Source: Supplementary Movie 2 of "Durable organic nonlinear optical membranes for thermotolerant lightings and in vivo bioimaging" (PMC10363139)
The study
The authors electrospin fibres in which a fluorescent dye, DAST, is held inside a cyclodextrin sugar matrix (HPβCD). Among other uses, they test the fibres as a stain for living Escherichia coli.

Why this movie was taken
It is the bright-field member of a set of three; the other two use 488 nm (one-photon) and 1000 nm (two-photon) excitation. E. coli (strain BNCC133264, no genetic modification mentioned) were grown in LB medium at 37 °C with shaking, then about 5 mg of fibres was added per 10 mL culture. Supernatant samples were taken at 8, 24 and 96 h and viewed on a Zeiss LSM 880 NLO confocal microscope. The text links this movie to the 24-96 h period, but the exact incubation time is not stated. Single greyscale panel, labelled "Bright field"; no fluorescence is shown, so grey levels do not report the dye. Scale bar 2 µm. Frame interval and total duration are not given; many of the 117 frames are repeats (about 14 distinct).

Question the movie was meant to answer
What do E. coli cells incubated with the fibres look like in real time in bright field, and how do they behave?

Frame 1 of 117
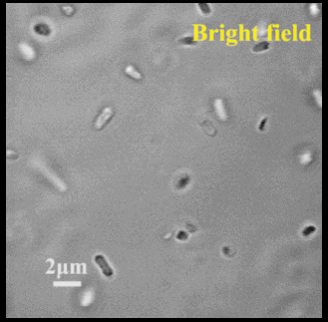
These are free-floating Escherichia coli, each a rod held in shape by a peptidoglycan wall between its inner and outer membranes. Respiring cells maintain a proton gradient across the inner membrane, which powers transport and, in flagellated cells, the motors that drive swimming. HPβCD is water-soluble, so the fibres should dissolve and release DAST, a positively charged styryl dye that probably binds the negatively charged envelope and may enter along the membrane potential. The movie asks whether cells kept with this material still look intact and how they move; bright field cannot show whether they took up dye.

The population is sparse and mostly single. Several cells keep smooth outlines and rounded poles, about 2 µm long and well under 1 µm wide, so their walls are holding shape. Such short rods fit nutrient-depleted, stationary-phase cells, as expected after a day or more in LB. Cells look dark or bright mainly because they lie at different depths, and the round ones are probably rods seen end-on. One longer, blurred rod, about 3 µm, may be tilted or not yet divided. A pale, outline-only cell could be an emptied ghost or simply lie near focus, where contrast vanishes. One frame cannot establish motility or viability.

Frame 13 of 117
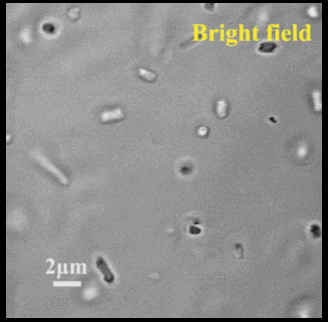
The cells are jostling and tumbling in the liquid rather than swimming. Most can be matched to a position within about 1 µm of their earlier one, and individual rods have shifted and turned by different amounts, as expected from Brownian motion. A modest shared displacement to one side suggests slow fluid drift as well. Reported swimming speeds for flagellated E. coli vary, from about 8 µm/s on average in one study of cells in buffer (PMC4938119) to 20 µm/s or more in others, but without a frame interval I cannot calculate speed, and passive motion does not mean the cells are dead.

Several short rods have reoriented, including one that swung by roughly 45°. The longest, now sharper at about 3.5 µm with no clear constriction, kept its heading, fitting the steep rise in rotational drag with length. The pale outlined cell is now probably the compact, bright disc nearby, a rod turned nearly end-on, so focus explains its faintness better than my ghost suggestion. A dark cell and its dimmer neighbour moved together, so they may be attached. No cell visibly divided or lysed.

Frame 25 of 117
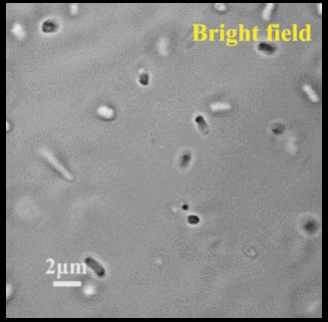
The cells are still tumbling passively, now clearly in three dimensions, with rods rolling about their short axes and passing through focus. The bright disc I took for an end-on rod has tipped into a tilted rod, one pole dark and sharp, the other fading, which supports that reading. A neighbouring short rod turned by nearly 90° while its centre barely moved, and two others foreshortened into compact shapes, so their apparent shortening is tilt rather than shrinkage. From dark-bright reversals I infer changes in depth, not in cell content.

The longest rod again kept its heading. Displacements are mostly under 1 µm and differ in direction, so drift seems weaker than thermal motion. Steps near 0.7 µm would take rods this size roughly half a second by diffusion in water, whereas a quarter turn of a flat-lying rod would usually take seconds. The fast-turning rod was therefore probably tilted, because a steep rod's visible heading can swing on a small rotation, and the interval may be under a second.

The dark cell and its small neighbour now have a clear gap, weakening my suggestion that they are attached; depth changes could also explain it. I see no division or lysis.

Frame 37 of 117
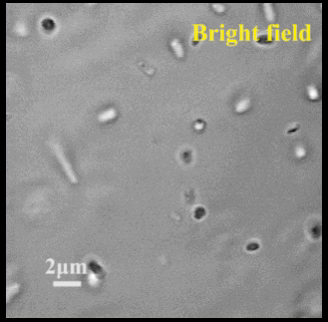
The cells are still diffusing and tumbling without directed runs, and this interval gives the best evidence that a pale outline means a cell near focus, not a lysed ghost. One faint, outline-only cell now looks dark and sharply edged at nearly the same spot. Over the same interval, a dark, bright-capped cell faded to an outline less than 1 µm away. Losing and regaining contents so quickly is implausible, so depth changes probably explain both.

The rod that had tipped into view now appears as a compact disc again, and the rod beside it foreshortened while shifting about 1.7 µm, the largest step I can follow here. The longest rod finally turned, but only by roughly 15°, still fitting its high rotational drag.

The dark cell and its small neighbour separated further, to about 1.4 µm, making attachment less likely. Elsewhere, a bright cell now overlaps a dark rod. Their opposite contrast suggests different depths, so this need not be contact. I see no division or lysis, but intact outlines do not establish viability.

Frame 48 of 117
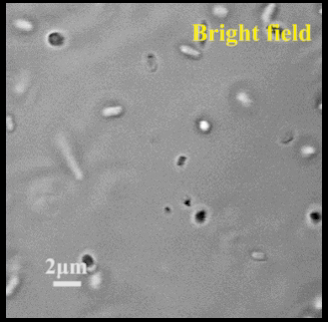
The cells keep diffusing and tumbling, and the overlapping pair from the last interval has now come apart. Centre-to-centre distance between its dark and bright members grew from about 0.9 to 1.5 µm or slightly less at the start, so they were probably passing at different depths rather than adhering. I see no sign of clumping, although a positively charged dye could in principle weaken the mutual repulsion of negatively charged envelopes.

Several short rods turned steeply with their centres moving 1 µm or less. The longest shifted about 0.5 µm and barely turned, again fitting its higher drag. The cell that had just become dark and sharply edged is a pale rod again about 0.7 µm away, and a thin dark cell elsewhere faded almost to an outline, further support for focus rather than lysis.

The dark cell's small neighbour stayed about 1.4 µm away but sharpened into a dark body near 0.5 µm, and a similar speck lies nearby. Both look narrower than the cells, so they may be fragments, minicells or undissolved fibre material, though steeply tilted cells remain possible. No cell visibly divided.

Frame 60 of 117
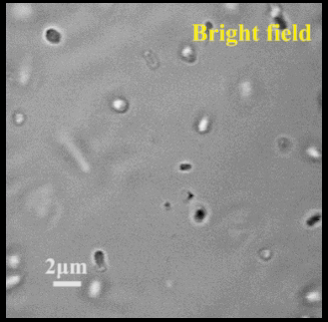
The cells are still rotating at random in three dimensions. At least three rods that lay nearly flat foreshortened into compact discs or rings, while a bright disc and a round dark cell opened into rods. The same sense of rotation can foreshorten a flat rod and open an end-on one, so that contrast alone does not exclude shear. Visible headings also turned both ways, however: the longest rod swung about 10° in one sense, and a bright rod near the field's edge and the short dark rod in the middle swung further in the other. That fits thermal rotation better than one uniform shear. Most centres moved under 1 µm, with no directed runs. Cells in late stationary phase often make few working flagella, but a non-motile strain or loss of membrane energy would look the same here.

The dark and bright cells that once overlapped are now about 2.2 µm apart, further evidence against adhesion. Another bright-dark pair at the edge of the field now touches or overlaps in projection, so contact there is open.

The speck nearest the dark cell now has a faint outline extending from one side, so it is more likely the pole of a tilted cell than the fragment or fibre debris I suggested. The other speck remains unresolved. I see no division or lysis.

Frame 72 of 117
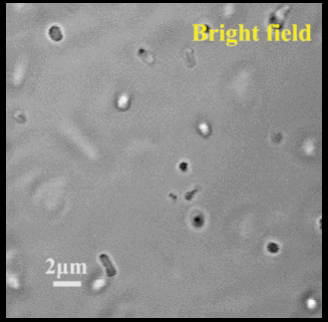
The cells are still tumbling and changing depth by thermal motion, and most centres again moved less than 1 µm with no directed run. The short dark rod near the middle tipped into a disc almost in place, while the lower rod opened from a foreshortened shape to a smooth cylinder about 1.8 µm long, so its wall still holds rod form. A pale ringed cell became a dark disc about 0.7 µm away, another focus reversal rather than a change in contents. The longest rod turned only about 10° and blurred as it left focus.

The lower dark rod and its bright neighbour drifted back to about 1.5 µm apart, so their spacing rises and falls as expected for independent diffusion.

The dark cell's small neighbour now looks like a club about 1.1 µm long with a narrow tail, which weakens my tilted-pole reading: a tilted rod nearby keeps its full width. Both specks turned and may be cell fragments or undissolved fibre. No cell divided or lysed.

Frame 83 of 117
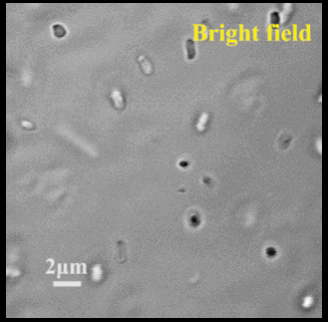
The cells are still diffusing and tumbling independently, and two rods now swap contrast in opposite directions. The lower rod faded from dark to a pale outline as it shifted about 1.4 µm and turned roughly 25°, keeping its length, while a pale rod in the upper part of the field became dark. A drifting microscope focus would be expected to push both the same way, so the cells themselves are probably changing depth. Two bright discs also opened into rods about 1.4 µm long, consistent with intact, wall-held cells tipping flatter.

The lower rod and its bright neighbour are now about 2.3 µm apart, again without adhesion. The longest rod turned only about 10°.

The club-shaped body moved about 1.5 µm and the smaller speck about 0.8 µm, while the nearby dark cell moved under 0.3 µm; smaller bodies generally diffuse faster, though one interval proves little. The club now looks like a dark spot with a faint haloed side, so a tilted cell is possible again. No cell divided or lysed.

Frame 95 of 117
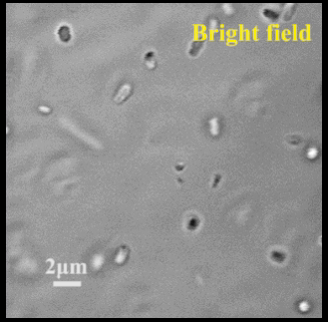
The cells are still tumbling independently, and one rod now shows directly how depth sets its appearance. In the upper part of the field, the pale outlined rod has become shorter with one pole dark and the other bright, as expected if it tipped so that its poles lie on opposite sides of focus. The lower rod similarly turned from a pale outline into a shorter bright body with one dark pole. Both support tilt over loss of contents.

Several short rods swung by about 25-50°, whereas the longest shifted about 0.6 µm and barely turned. More cells moved to one side than the other, but some went the opposite way, so a weak drift is possible; I see no run.

The club is again a narrow, tapered body about 1 µm long, which favours a minicell, cell fragment or fibre remnant over the tilted cell I revived. It now lies well over 3 µm from the larger dark cell it began beside, so those two were not attached. The smaller speck closed from about 2 to 0.9 µm of a different cell, the compact dark one in the middle, without visible attachment. No cell divided or lysed.

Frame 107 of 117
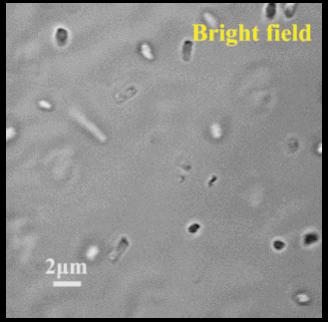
The cells are still diffusing and tumbling, and traffic across the field's edge now argues against a strong common flow. On one side, a dark cell whose halo was already at the border moved roughly 1 µm into view, while a bright disc above it moved about 0.7 µm the other way and is partly out of view. Neither step suggests a swimming run.

The lower rod tipped flatter, opening to about 1.9 µm with one pole still dark, so its wall-held shape was preserved through the earlier shortening. A bright rod near the longest cell faded to a thin outline in place, another probable passage through focus. The longest rod moved about 0.8 µm and turned under 10°, but one end sharpened, suggesting slight tilt.

The club moved only about 0.3 µm, no more than the larger dark cell it began beside, weakening my size-based diffusion argument. The compact dark cell in the middle and the smaller speck faded together about 0.7 µm apart, so attachment remains possible but unproven. No cell divided or lysed.

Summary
E. coli* cells are rods because a peptidoglycan wall resists turgor. Too small to have useful inertia, they are jostled continually by water molecules unless flagella drive them. From frames 1 to 107, these cells mostly diffused, rolled and changed depth; real times are unknown, but step sizes near 0.6 µm would take a few tenths of a second in water. By frame 25, short rods had swung by up to about 90°, and around frames 37-48 some pale and dark cells exchanged appearance. At frame 60, some rods foreshortened while others opened, and headings turned both ways. The lower rod was dark at frame 1, foreshortened at 60, pale at 83 and again rod-shaped with one dark pole at 107, so depth and tilt probably explain its changes. An apparently overlapping pair separated from frame 48, arguing against adhesion there. The longest rod stayed within roughly 20° of its heading, fitting high rotational drag. A slow shared drift, averaging about 0.2 µm per new image, underlay the jostling and added up to about 2 µm, more than my interval-by-interval notes suggested. No visible cell divided or lysed.

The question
This movie answers the question partly. On appearance, most cells are smooth, separate rods about 1.5-2 µm long, with one rod above 3 µm; frames 1, 83 and 107 show this, and frames 60-107 show rod shape returning after tilt. On behaviour, frames 1-107 show Brownian tumbling plus slow drift, without recognisable swimming runs, division, lysis or large clumps. One bright-dark pair at the field's edge stayed within about 1.2 µm from frames 60 to 107 while its members turned separately, so contact there is unresolved. Without a known frame interval, brief runs between frames cannot be excluded. Rods do fluoresce in the companion 488 and 1000 nm movies, which appear to show other fields, so labelling is reported there but not for these cells. The movie cannot establish viability or an effect of the fibres: intact outlines can persist in dead cells, and there is no untreated control, viability stain or stated sampling time.

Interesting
The longest rod moved about 4.5 µm between frames 1 and 107, roughly broadside. Swimming should follow its axis, so flow is likelier (moderately sure). The bright cell beside the lower rod, the club and the smaller speck also moved about 3.3-4.4 µm in broadly the same direction, while several other cells moved under 2 µm, perhaps because they lay at other depths. Tracer beads at several depths, with timed tracking, would test this.

That rod kept its length without a clear constriction. Ordinary size variation may suffice, since two-day stationary-phase cells of another strain averaged 2.6 ± 0.5 µm (PMC7298701), but a delayed divider or mild stress filament is possible (low confidence, one cell). Cell-length distributions with and without fibres, HPβCD alone and DAST alone, plus FtsZ and nucleoid imaging, would distinguish these.

Narrow bodies about 1 µm or less recur near the middle of the field, clearest at frames 60, 72 and 95. One began beside a dark cell and ended about 3.7 µm from it; the other ended about 0.7 µm from a different cell. They could be minicells, fragments or fibre residue (identity unresolved). DNA and membrane stains plus a cell-free fibre control would help: minicells should have membrane without chromosomal DNA, whereas residue should also appear without cells.

